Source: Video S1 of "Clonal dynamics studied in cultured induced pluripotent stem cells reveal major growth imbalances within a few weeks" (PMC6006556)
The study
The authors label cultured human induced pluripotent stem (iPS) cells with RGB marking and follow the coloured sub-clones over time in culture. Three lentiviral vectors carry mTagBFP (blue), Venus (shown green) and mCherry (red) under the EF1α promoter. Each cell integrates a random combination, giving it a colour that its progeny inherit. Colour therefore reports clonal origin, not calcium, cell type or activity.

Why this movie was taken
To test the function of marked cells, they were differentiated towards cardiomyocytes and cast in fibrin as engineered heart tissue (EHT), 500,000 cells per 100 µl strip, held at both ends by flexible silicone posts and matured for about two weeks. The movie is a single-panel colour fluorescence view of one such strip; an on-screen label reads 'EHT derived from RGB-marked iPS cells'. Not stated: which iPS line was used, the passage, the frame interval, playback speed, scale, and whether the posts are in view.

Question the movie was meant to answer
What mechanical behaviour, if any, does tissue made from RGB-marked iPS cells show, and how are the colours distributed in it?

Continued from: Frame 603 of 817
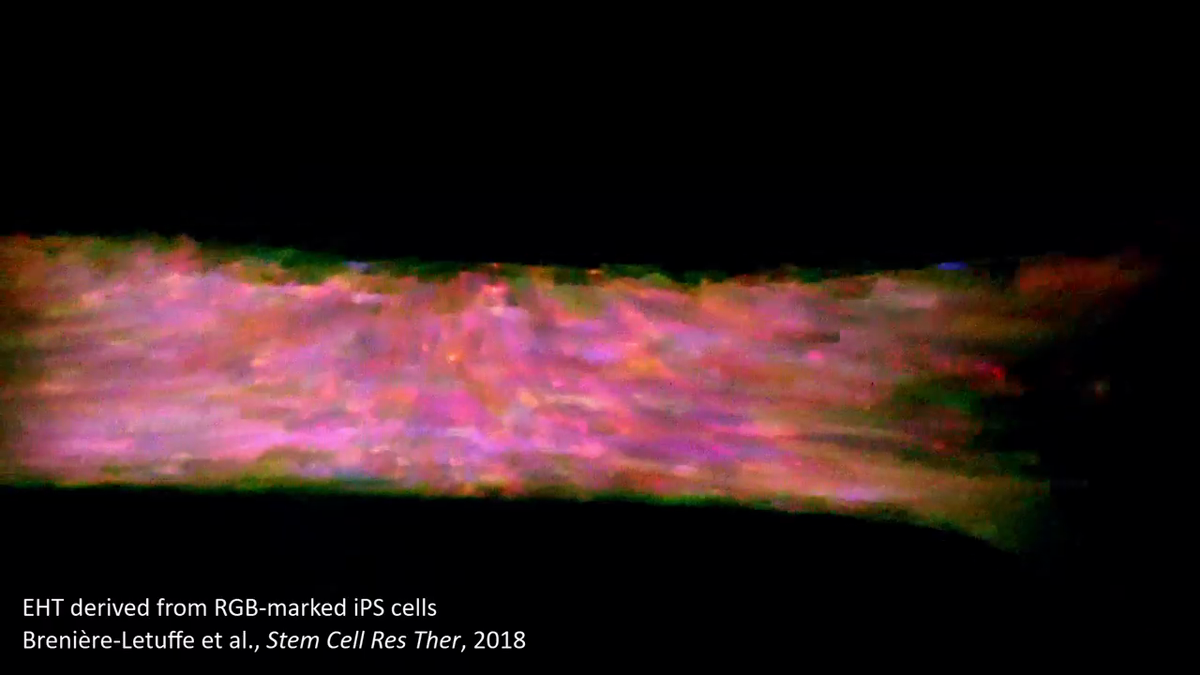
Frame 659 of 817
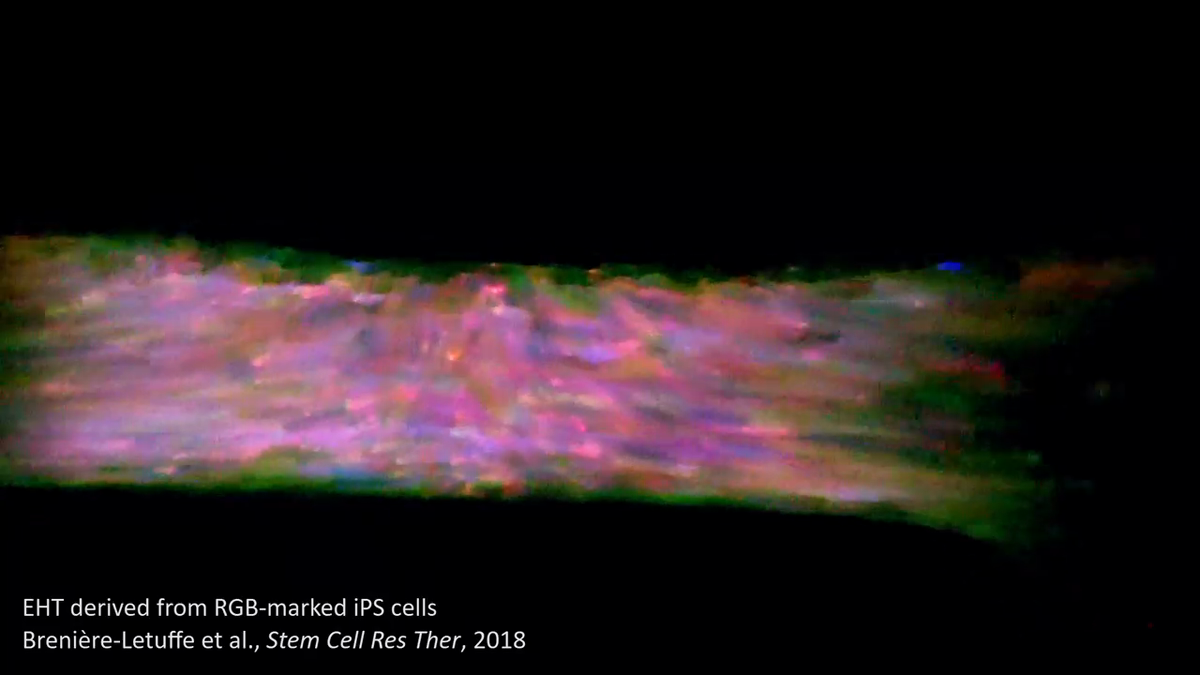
The engineered heart tissue finishes relaxing, rests and beats once more, ending at nearly the same stage of relaxation. The strip is near full length by frame 612 and still through 631, then about 5% shorter at 641. At 650, near peak, the marginal mTagBFP patches are about 16% closer and the tissue is wider, curving around the probable post. By 659 roughly a third of that shortening remains, as at 603, so one cycle now takes about 56 frames. The myocytes probably reload their calcium stores during rest and are again being re-stretched as cross-bridges detach.

Between about frames 645 and 659 the extra mCherry signal subsides to its former level over the whole strip, while clonal patches keep their neighbours. It falls within a fraction of a beat, far faster than fluorescent proteins turn over, and it rose just as fast. A temporary change in mCherry exposure or display balance therefore explains it better than any change in the cells. Beat depth stayed the same throughout, so contraction was unaffected.

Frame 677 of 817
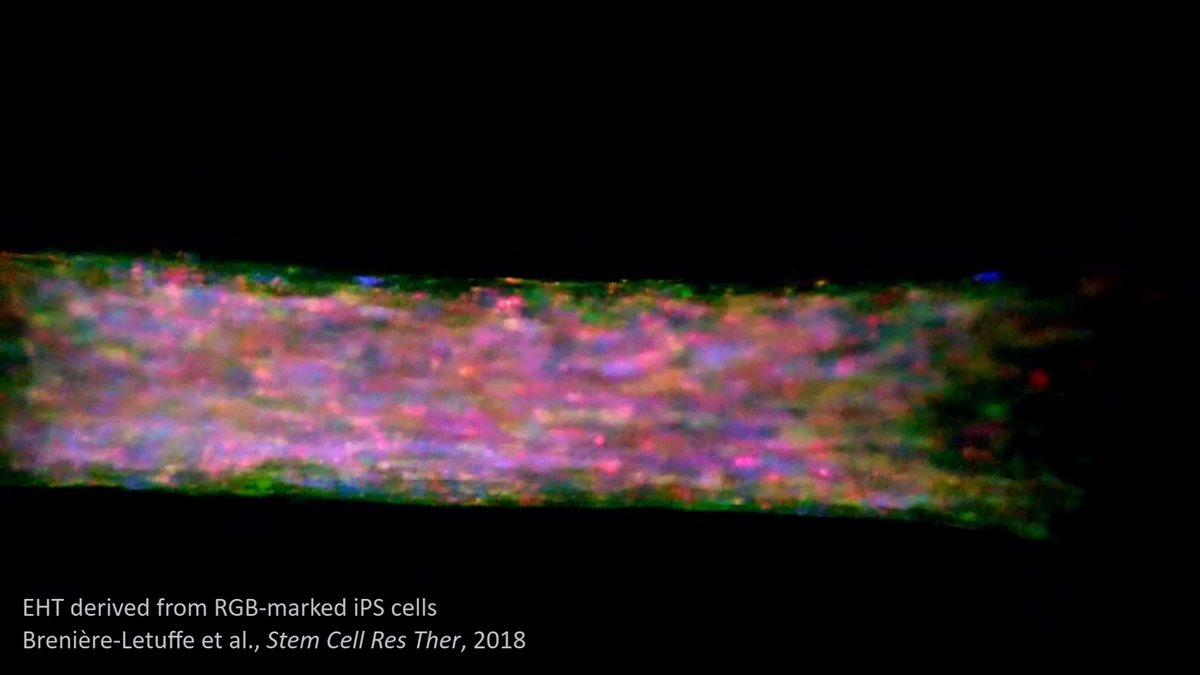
The engineered heart tissue completes this relaxation and enters rest. The two marginal mTagBFP patches separate by a further 4–5%, about two-thirds of it in the first three frames; the rest fades out by about frame 671. No segment stays shortened, but the whole strip first sits slightly displaced away from the visible post end and then drifts back, so that end straightens last. The last bound cross-bridges are probably detaching as SERCA lowers calcium, with the stretched matrix and unbending posts setting the slow tail; the posts may differ in stiffness or in how the tissue grips them. No new beat begins.

The strip also swings sideways as it lengthens, most in the middle and less at the ends, so it unbends from a bow while narrowing only about 3% there. The tissue probably pulls slightly off-axis or attaches to the posts asymmetrically, although stronger contraction along one margin is possible.

Once motion stops, streaks across the core resolve into shorter clonal patches, some oblique to the axis. Cell alignment should therefore be judged only at rest, where it looks modest and clearest along the margins. Clonal neighbours stay unchanged.

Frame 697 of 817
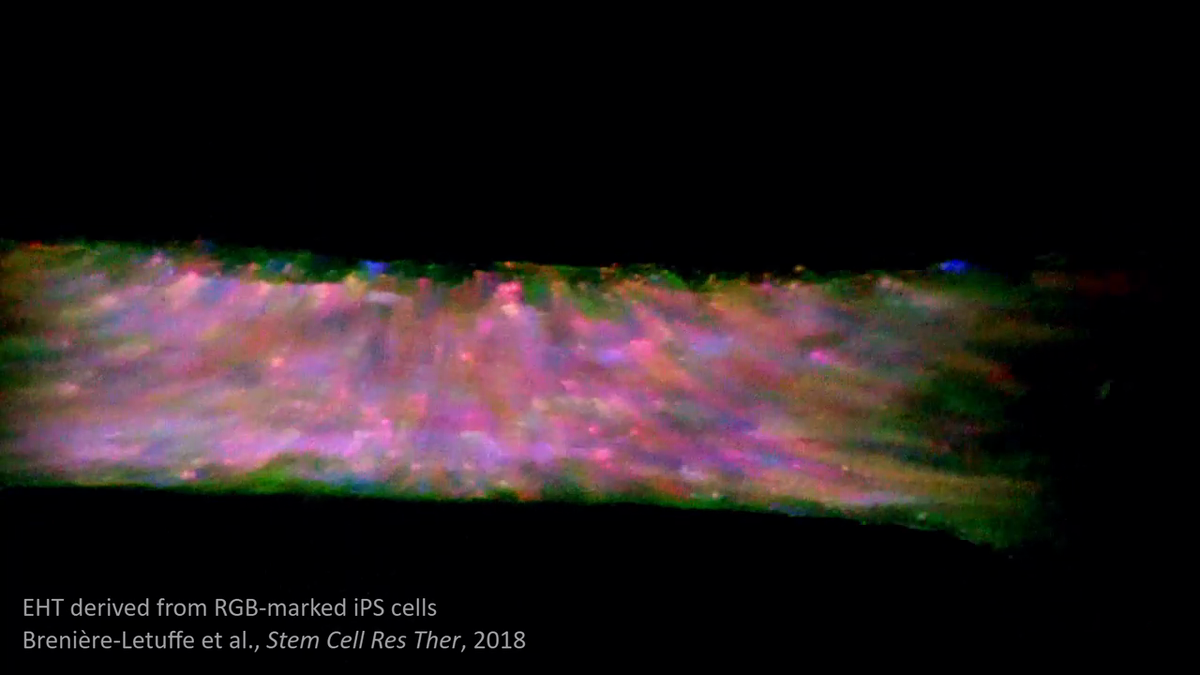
The engineered heart tissue ends its rest and begins another contraction. The strip stays still from frame 677 through 694, with no creeping shortening or isolated clonal twitch. By 697 the two marginal mTagBFP patches are about 6–7% closer, much as at 641 one cycle earlier, so the cycle is now just under 56 frames. Probably calcium has just risen across the coupled myocytes and cross-bridges are rapidly recruited before the posts' resistance slows shortening.

Motion blur now traces how the tissue moves. Marked patches smear obliquely inward in both halves but almost straight across the strip near the middle, where lengthwise movement cancels. Both halves are already about 6–8% shorter, so shortening runs along most of the length, not in one strong segment; these streaks are not cell orientation.

The strip also widens by a few percent and swings sideways, most in the middle, reversing its shift during relaxation. Lengthwise shortening is about 6% near both margins, so unequal contraction is not needed for this early swing. It may be the slightly curved resting strip being pulled straight, with off-axis loading or attachment adding to it.

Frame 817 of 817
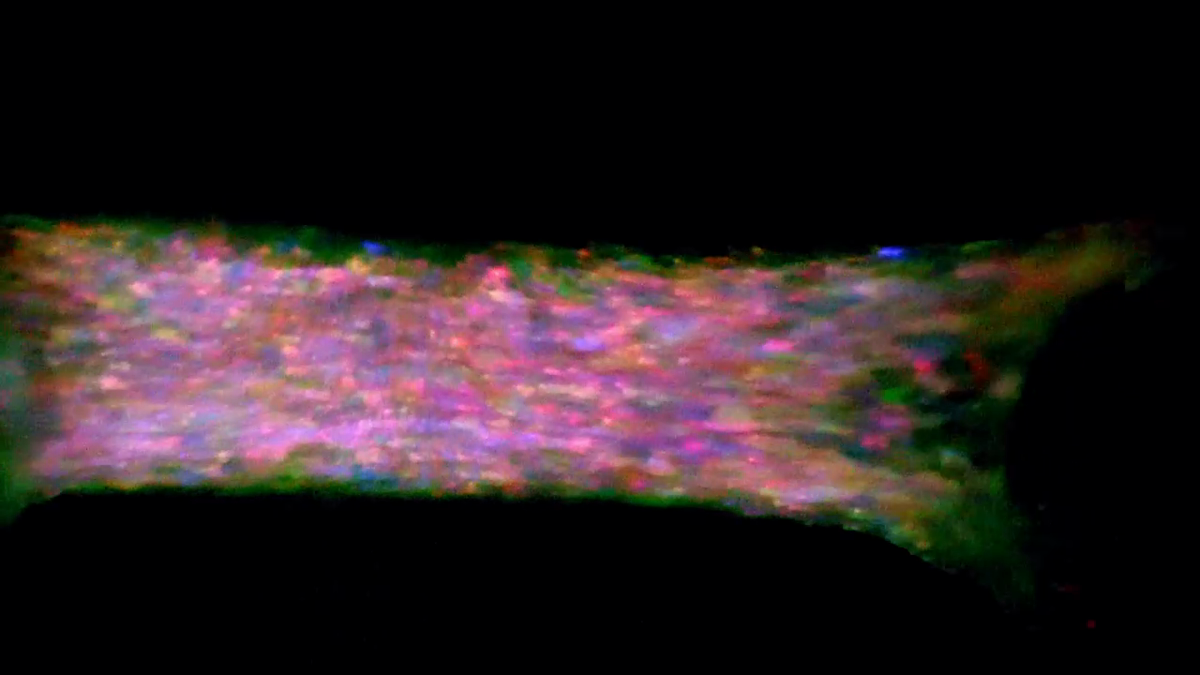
The engineered heart tissue finishes the beat under way at frame 697, completes one more and ends the movie at the peak of a third. The strip is about 16% shorter at 761. Somewhat over half of that shortening remains at 769 and almost none by 782. The tissue then rests through 803, is about 8% shorter at 809 and reaches essentially full shortening at 817, with both ends flaring inward, probably against bent posts. At peak, the myocytes' cross-bridge force probably just balances the posts' recoil.

The interior shortens about as much as the margins. Differently marked clones remain finely intermixed and keep their neighbours, so marking is compatible with coordinated, reversible beating. Without an unmarked control, it cannot show unimpaired force.

The cycle has crept down to under 56 frames, from nearly 58 at the start, while beat depth has barely changed. Most of that saving comes from shorter rest, as expected if pacemaking has quickened slightly, and mTagBFP has dimmed by a few percent. These slow trends fit successive beats, probably spontaneous, better than a looped clip or fixed-rate pacing; drifting frame spacing cannot be excluded. Fifteen beats still say little about endurance.

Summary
This engineered heart tissue is a compacted strip of cardiomyocytes, probably with other cells, that works as one contractile unit. It rests until about frame 13, shortens by about 16% as it widens, holds briefly near frames 27–29, and regains most of its length by 43. Fourteen full beats follow one another with similar amplitude, and a fifteenth is at its peak in frame 817. The cycle shortens steadily from nearly 58 frames to under 56, mostly through shorter rest. Each beat rises abruptly, relaxes fast and ends in a slow tail. Both ends draw inward and flare, probably bending the posts, which then re-stretch the strip.

The likely chain is a spreading action potential, calcium release and cross-bridge cycling, then calcium removal; none of these was measured. Clonal patches move together and return to the same neighbours. mCherry signal is a quarter to a third higher from roughly frame 545 to 650, rising and falling over the whole strip within a fraction of a beat, which points to a change in imaging or display, not in reporter expression.

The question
The movie answers partly. Its visible behaviour is clear: the tissue made from RGB-marked cells contracts rhythmically, reversibly and along its whole visible length, by about 16% in the middle and 18–19% toward each end. Frames 1, 29 and 43 show one beat; 453 and 817, with the kymograph, show repetition. Core and margins shorten by similar amounts. Clonal origins are finely intermixed, with mixed mCherry and mTagBFP signal dominating the core and Venus more apparent along the margins (frames 1, 453, 817).

The movie gives neither real-time rate nor force. The steadily shortening cycle and slight mTagBFP dimming argue against a looped clip and against fixed-rate pacing, so beating is probably spontaneous, unless the frame spacing drifts. Fifteen beats leave endurance untested. Without an unmarked control the movie cannot show normal function, nor which marked cells are contractile.

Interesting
First, the strip bows sideways at every beat, most in its middle, and unbends on relaxation. The movement is certain. Early in the upstroke both margins shorten equally, which fits a slightly curved strip being pulled straight and off-axis attachment; at peak one margin shortens about one percentage point more, so a small difference in contraction may add to it. The strip also relaxes slightly displaced away from the visible post, which recoils last, perhaps because the two posts or their attachments differ. Tracking both posts, mapping strain across the width and remounting the strip in reverse would separate these.

Second, the rate creeps up by about 4%. I am confident of the drift in frames but not of its cause. Warming would do this, since the beating frequency of cardiomyocytes from human iPS cells rises with temperature (PMC10098744). A time-stamped recording with logged temperature and illumination would test it.

Third, Venus dominates both margins although it is no brighter there than in the core; mCherry and mTagBFP simply fall off more. Thin tissue exposing weak Venus signal or background is therefore somewhat likelier than Venus-rich surface clones. Optical sections, single-channel images and unmarked controls would test this.

Fourth, differently marked patches shorten and re-lengthen almost evenly (frames 601–603), and no clone visibly lags. I am fairly confident at this resolution, but this could reflect electrical synchrony or passive carriage of non-contractile cells. High-speed calcium or voltage imaging in a spectrally separate channel, gap-junction blockade and troponin staining by clone would distinguish them.

